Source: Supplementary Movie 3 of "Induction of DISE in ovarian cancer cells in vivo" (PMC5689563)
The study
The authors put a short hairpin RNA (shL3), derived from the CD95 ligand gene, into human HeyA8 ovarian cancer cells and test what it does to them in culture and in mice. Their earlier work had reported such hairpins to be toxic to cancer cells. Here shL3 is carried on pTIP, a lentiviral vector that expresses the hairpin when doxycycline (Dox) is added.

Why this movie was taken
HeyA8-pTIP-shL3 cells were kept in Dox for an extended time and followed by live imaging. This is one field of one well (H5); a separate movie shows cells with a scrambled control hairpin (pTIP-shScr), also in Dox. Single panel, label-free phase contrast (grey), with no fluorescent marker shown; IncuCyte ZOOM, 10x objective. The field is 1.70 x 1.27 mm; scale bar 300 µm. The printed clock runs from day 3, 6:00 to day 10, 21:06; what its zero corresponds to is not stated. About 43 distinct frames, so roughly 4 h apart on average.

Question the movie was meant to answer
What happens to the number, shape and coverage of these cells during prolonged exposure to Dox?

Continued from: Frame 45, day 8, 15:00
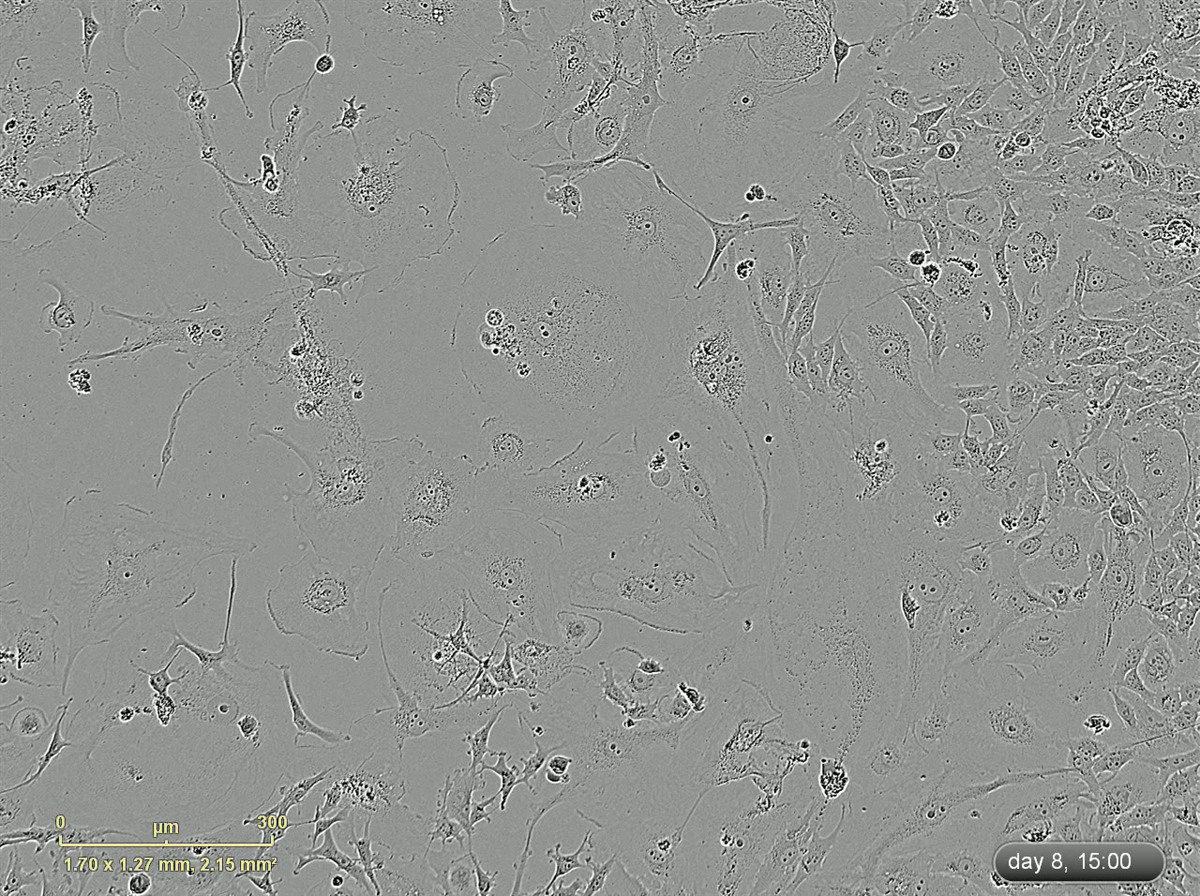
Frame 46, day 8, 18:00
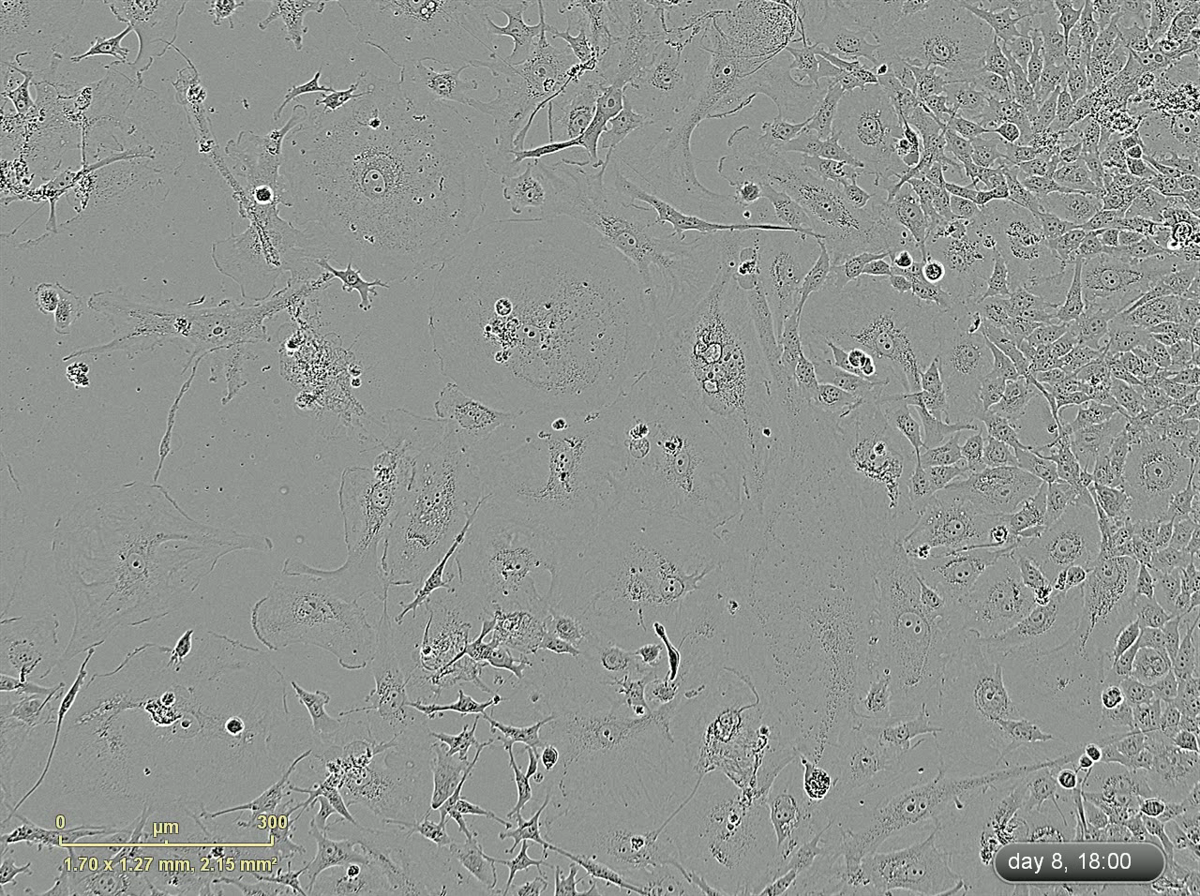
The small-celled population is still cycling and repacking. The rounded cell with the dark midline bar is gone, and flat, granular cells fill its place, as expected if it finished mitosis and its daughters re-adhered; separation itself was missed. A second rounded cell beside the large giant near the right edge has likewise given way to flat cells, while new round cells appear farther down the layer. A net gain over 3 h is too small to count reliably. At the layer's left border, small cells now skirt a broad giant, probably steered by its sheet.

Death probably continues: the old doublet stays round, and a new dense pair sits beside that giant, either dying cells or a late division. The vacuolated body at lower right is compact and smoother again, so its ragged outline was weak evidence of death, though its long rounding still favours it. The central elongated giant refills with large vacuoles, extending its reversible swelling, while the upper-left giant spreads its clumped granules and flattens.

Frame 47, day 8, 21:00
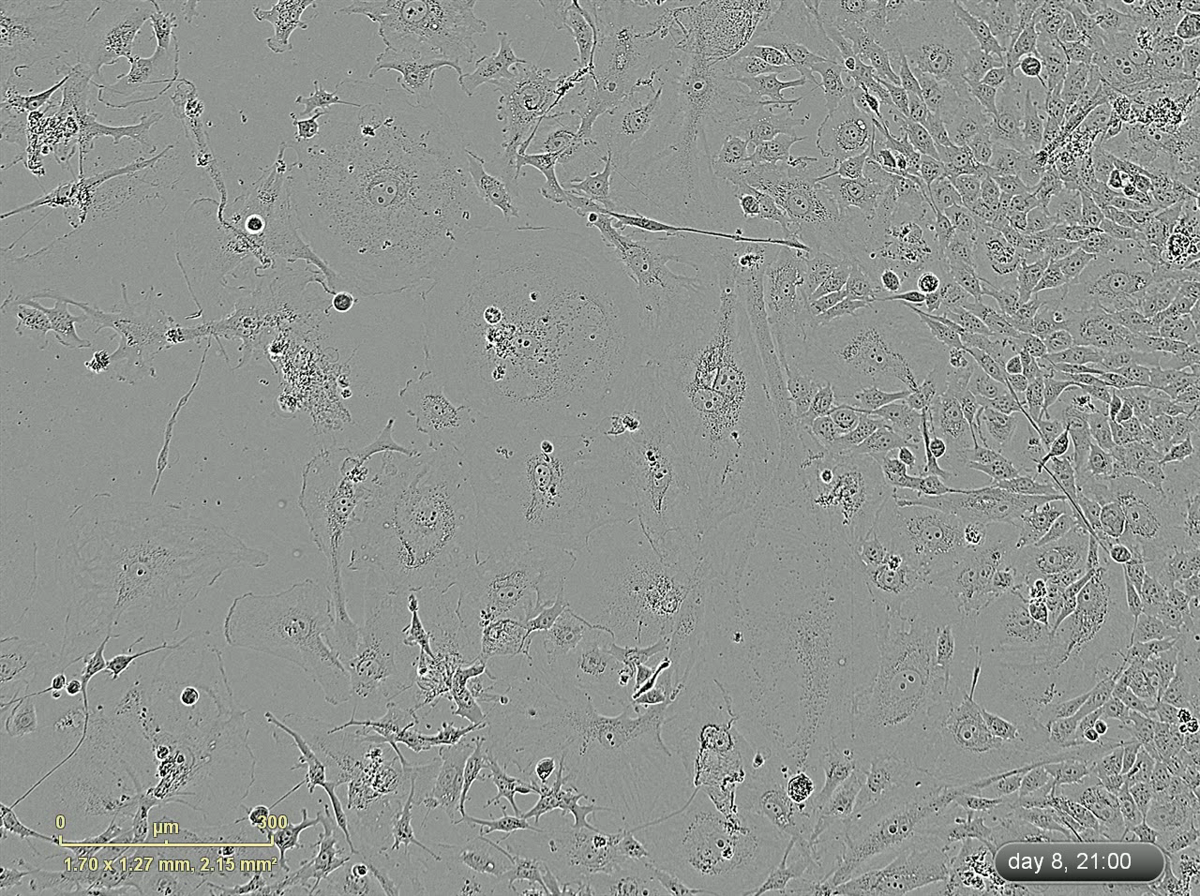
The small-celled population keeps filling in and is now stretching into streams. In the right-hand layer, neighbouring cells lie more nearly parallel, and a long thin process running through it looks straighter, so contractile cells are probably pulling against their attachments while crowding guides their alignment.

The dense pair I left as dying or dividing is gone from beside its giant, and flat small cells now lie just below that spot. This fits daughters re-adhering, but two round cells farther down could be the same pair displaced. At the far left, an oval doublet becomes two angular, spread cells, a possible division among the giants too.

Damage persists alongside. The old doublet stays round, a clump of vacuolated bodies appears in the upper-right layer, probably dying cells, and the ragged giant there draws out into granular strands. The central elongated giant again loses most of its large vacuoles, so its swelling remains reversible.

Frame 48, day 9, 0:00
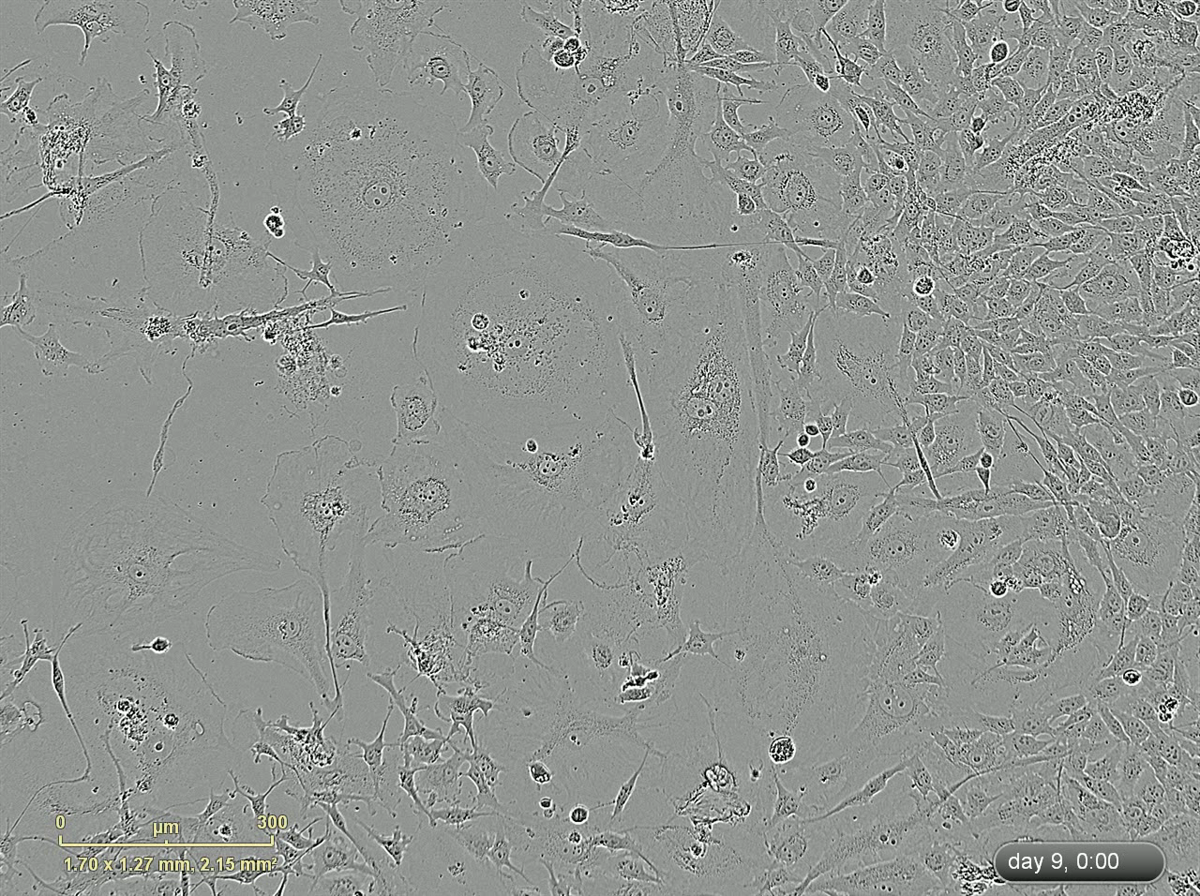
The small-celled population keeps closing its gaps and probably keeps cycling, though 3 h is too short for a reliable net count. Small, granular cells pack more evenly through the upper-right layer, and a newly rounded cell near its right edge carries a dark central band, probably a metaphase plate.

Tension is being redistributed as cells rearrange. The long straight process I linked to pulling loses its continuous line among several shorter, curved ones, so an anchor probably gave way. Nearby, a thick, straight process now extends from the clear-edged giant's sheet, although it may belong to an overlying cell.

I called the clump of vacuolated bodies in the upper-right layer probably dying; it is gone and an angular cell lies there, so detachment or re-spreading is possible. The ragged giant nearby appears as separate granular patches, as expected if it is breaking up or being overrun. The central elongated giant remains without large vacuoles, while other giants stay spread but heavily granular.

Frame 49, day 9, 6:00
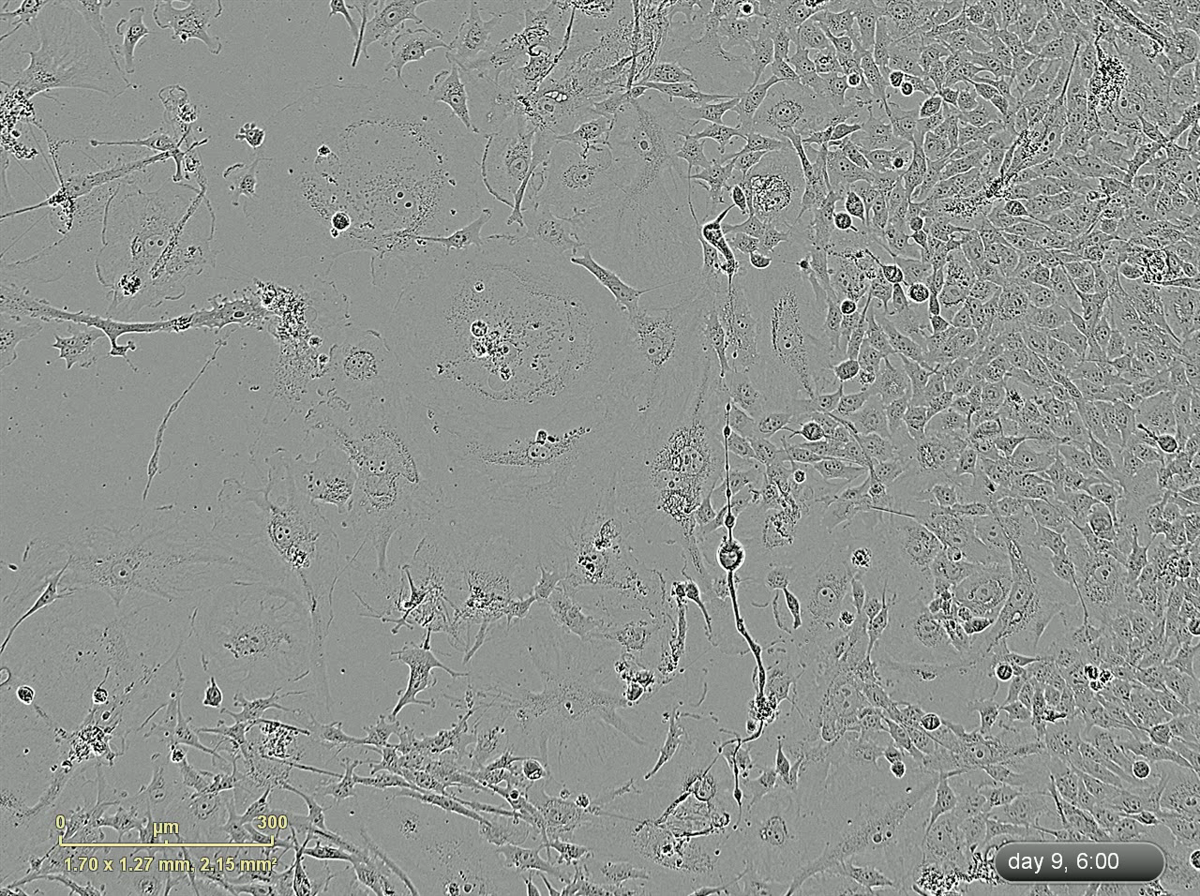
The small-celled population keeps advancing and is now displacing or squeezing the giants at its border. Two giants there shift away from the layer, one by roughly 100 µm while becoming slender, and small cells occupy the ground they leave. Crowding, active crawling by the giants, or both could explain this.

More rounded cells appear along that border, some still tethered by thin processes. Mitotic cells can keep such retraction fibres, so some are probably dividing, but contraction or early death looks similar. The candidate metaphase cell near the right edge has given way to flat cells, although a rounded, tethered cell lies nearby.

A long, slender giant that had lain as a smooth, straight sheet beside the central elongated one is gone, and a dense, beaded strand about 700 µm long now runs along its line through a round vacuolated body. That giant has probably contracted abruptly while its ends stayed anchored; beading could mean failing cytoskeletal support. The long-rounded vacuolated cell at lower right is no longer in its place, probably detached.

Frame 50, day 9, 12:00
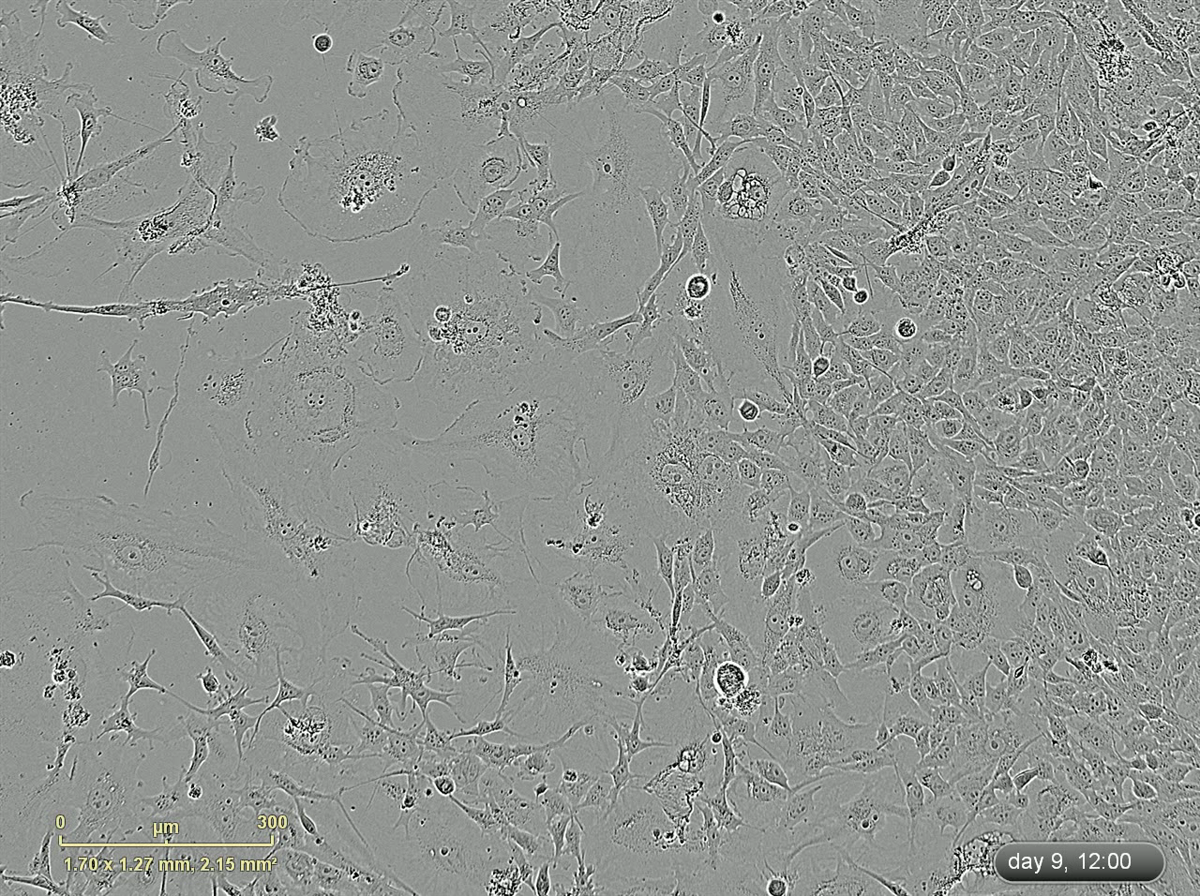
The small-celled population is still outgrowing its losses and closing around the giants. Small cells pack the right-hand layer more tightly, infill much of the bare ground among the lower-right giants, and form a longer column along the layer's left border. Most of the rounded, tethered cells I noted there have given way to flat ones, which favours division over death for many of them, though simple re-spreading is possible. A newly rounded cell at that border carries a dark midline bar, probably a metaphase plate.

The beaded strand has failed: its long processes are gone, and a large, round, vacuolated body now sits about 180 µm lower, beside the debris at its former lower anchor. The upper attachment probably gave way and tension pulled the cell body down; it is probably dying.

Other giants contract too. One in the upper left gathers its scattered granules around its centre and draws in to a sharp, ragged edge, while another beside the layer fills with large vacuoles. Whether the dividing cells still express shL3 remains unknown.

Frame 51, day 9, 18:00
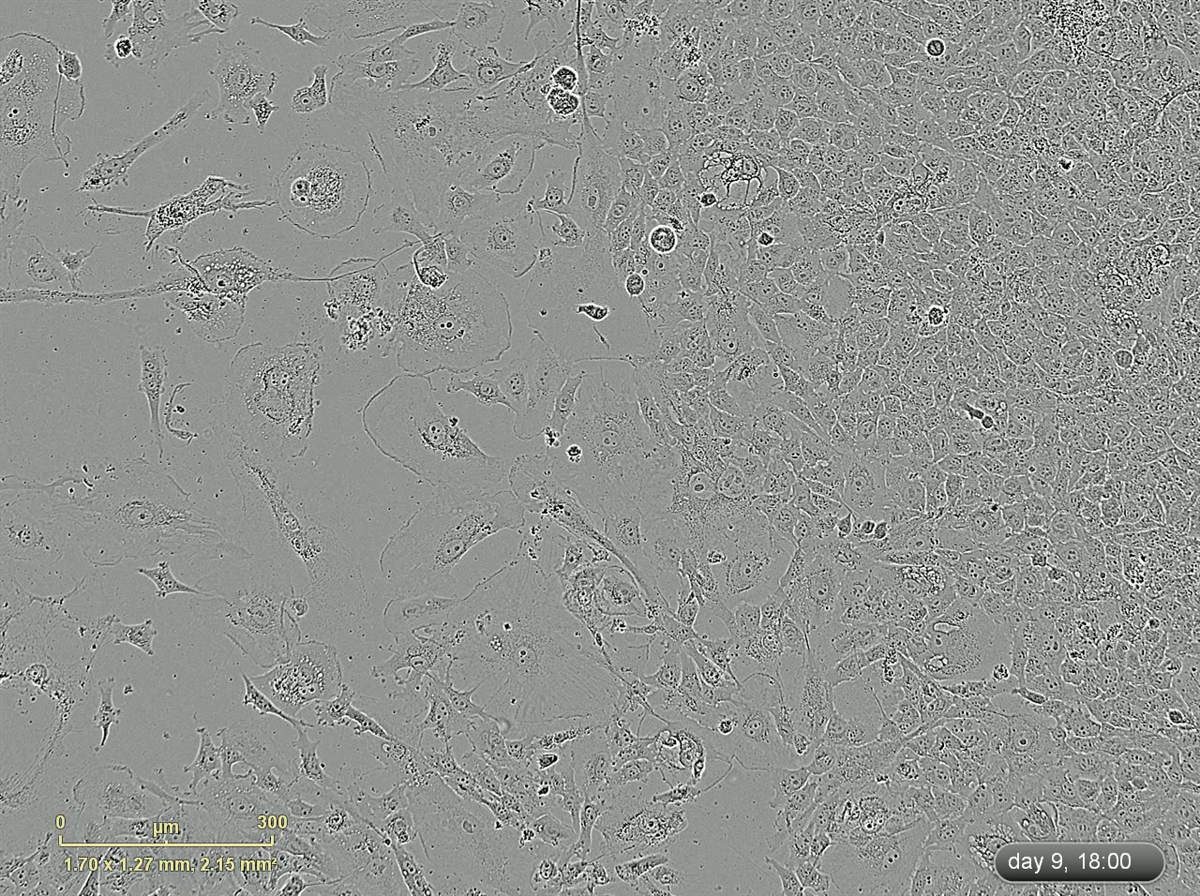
The small-celled population is maturing from advancing strands into an epithelial-like sheet while still gaining ground. In the right-hand layer, narrow, spindly cells give way to closely fitted polygons with clear nuclei, as expected when crowding makes cells press together along more of their margins. In the upper half, the layer's border moves roughly 100 µm into giant-held ground, and small cells now occupy the clear sheet where a long giant lay. Whether they pushed it aside, crawled over it or replaced it cannot be told.

Many rounded, tethered cells there have flattened, and the candidate metaphase cell is no longer evident, consistent with continuing division.

The giants keep diverging. The vacuolated one beside the layer becomes a ragged mesh hemmed in by small cells, probably failing. The upper-left giant probably contracts further, to a disc about 140 µm wide, while the left strand's body re-spreads, still tethered by its tail. The large round body left by the beaded strand is gone, probably detached, supporting death.

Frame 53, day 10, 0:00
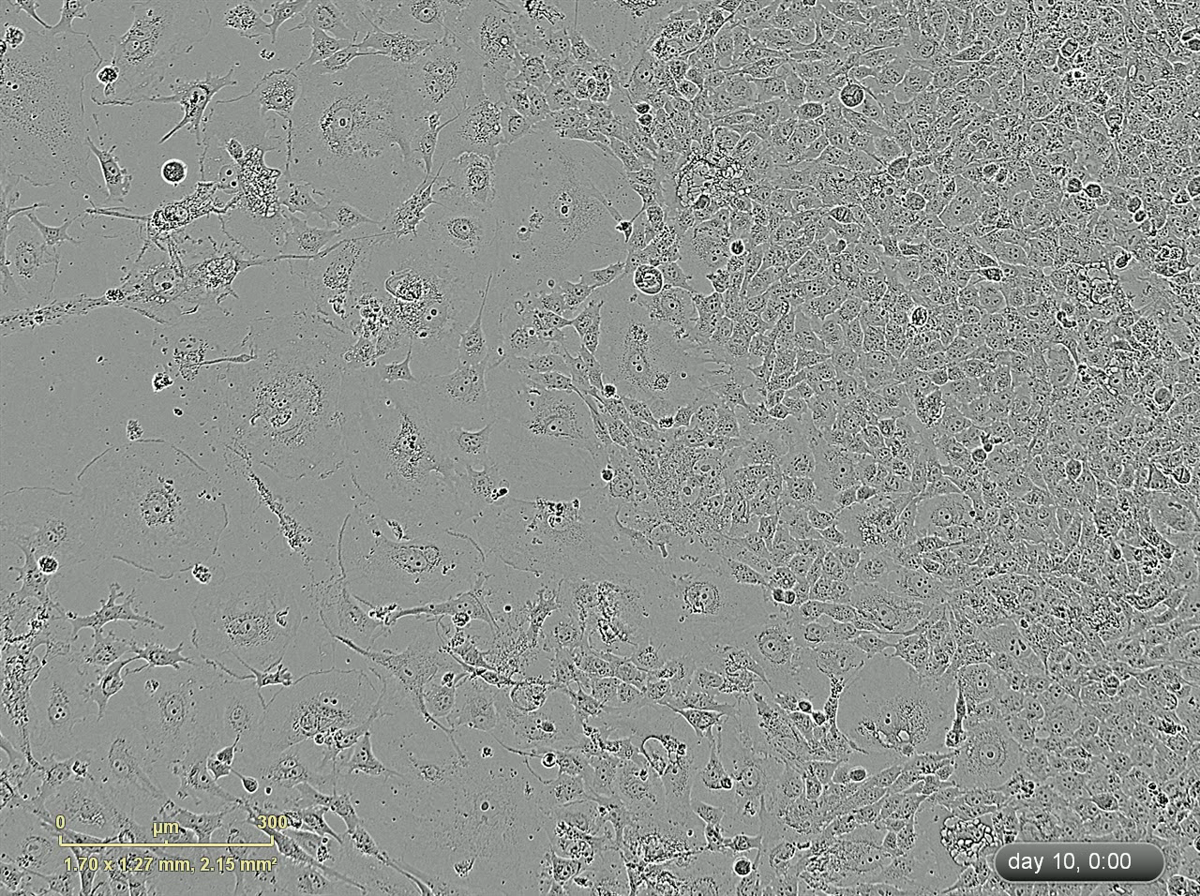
The small-celled population is still cycling, but its front has stopped advancing evenly. More cells round up across the layer than at 18:00. Several seen rounded at 21:06 have flat cells in their places by 0:00, while others round elsewhere, a turnover that favours mitosis over death. A vacuolated round body at the border stays round throughout, so it is probably dying. The neat polygonal packing I called maturation looks looser, perhaps because rounding cells and local pulling disturb it, though focus may contribute.

Giants push back. Two now hold broad clear sheets at the upper border, from which small cells have locally withdrawn. A vacuolated giant enclosed by the lower layer moves roughly 140 µm toward more open ground; small cells fill in behind and bunch into dense strands along its sides. It therefore remains motile despite its swelling.

The contracted upper-left giant most likely does not re-spread: it lengthens at 21:06, then appears to draw into a granular clump by 0:00, perhaps failing. The broad sheet beside it is probably a neighbour that was already spread at 18:00 and has crawled closer.

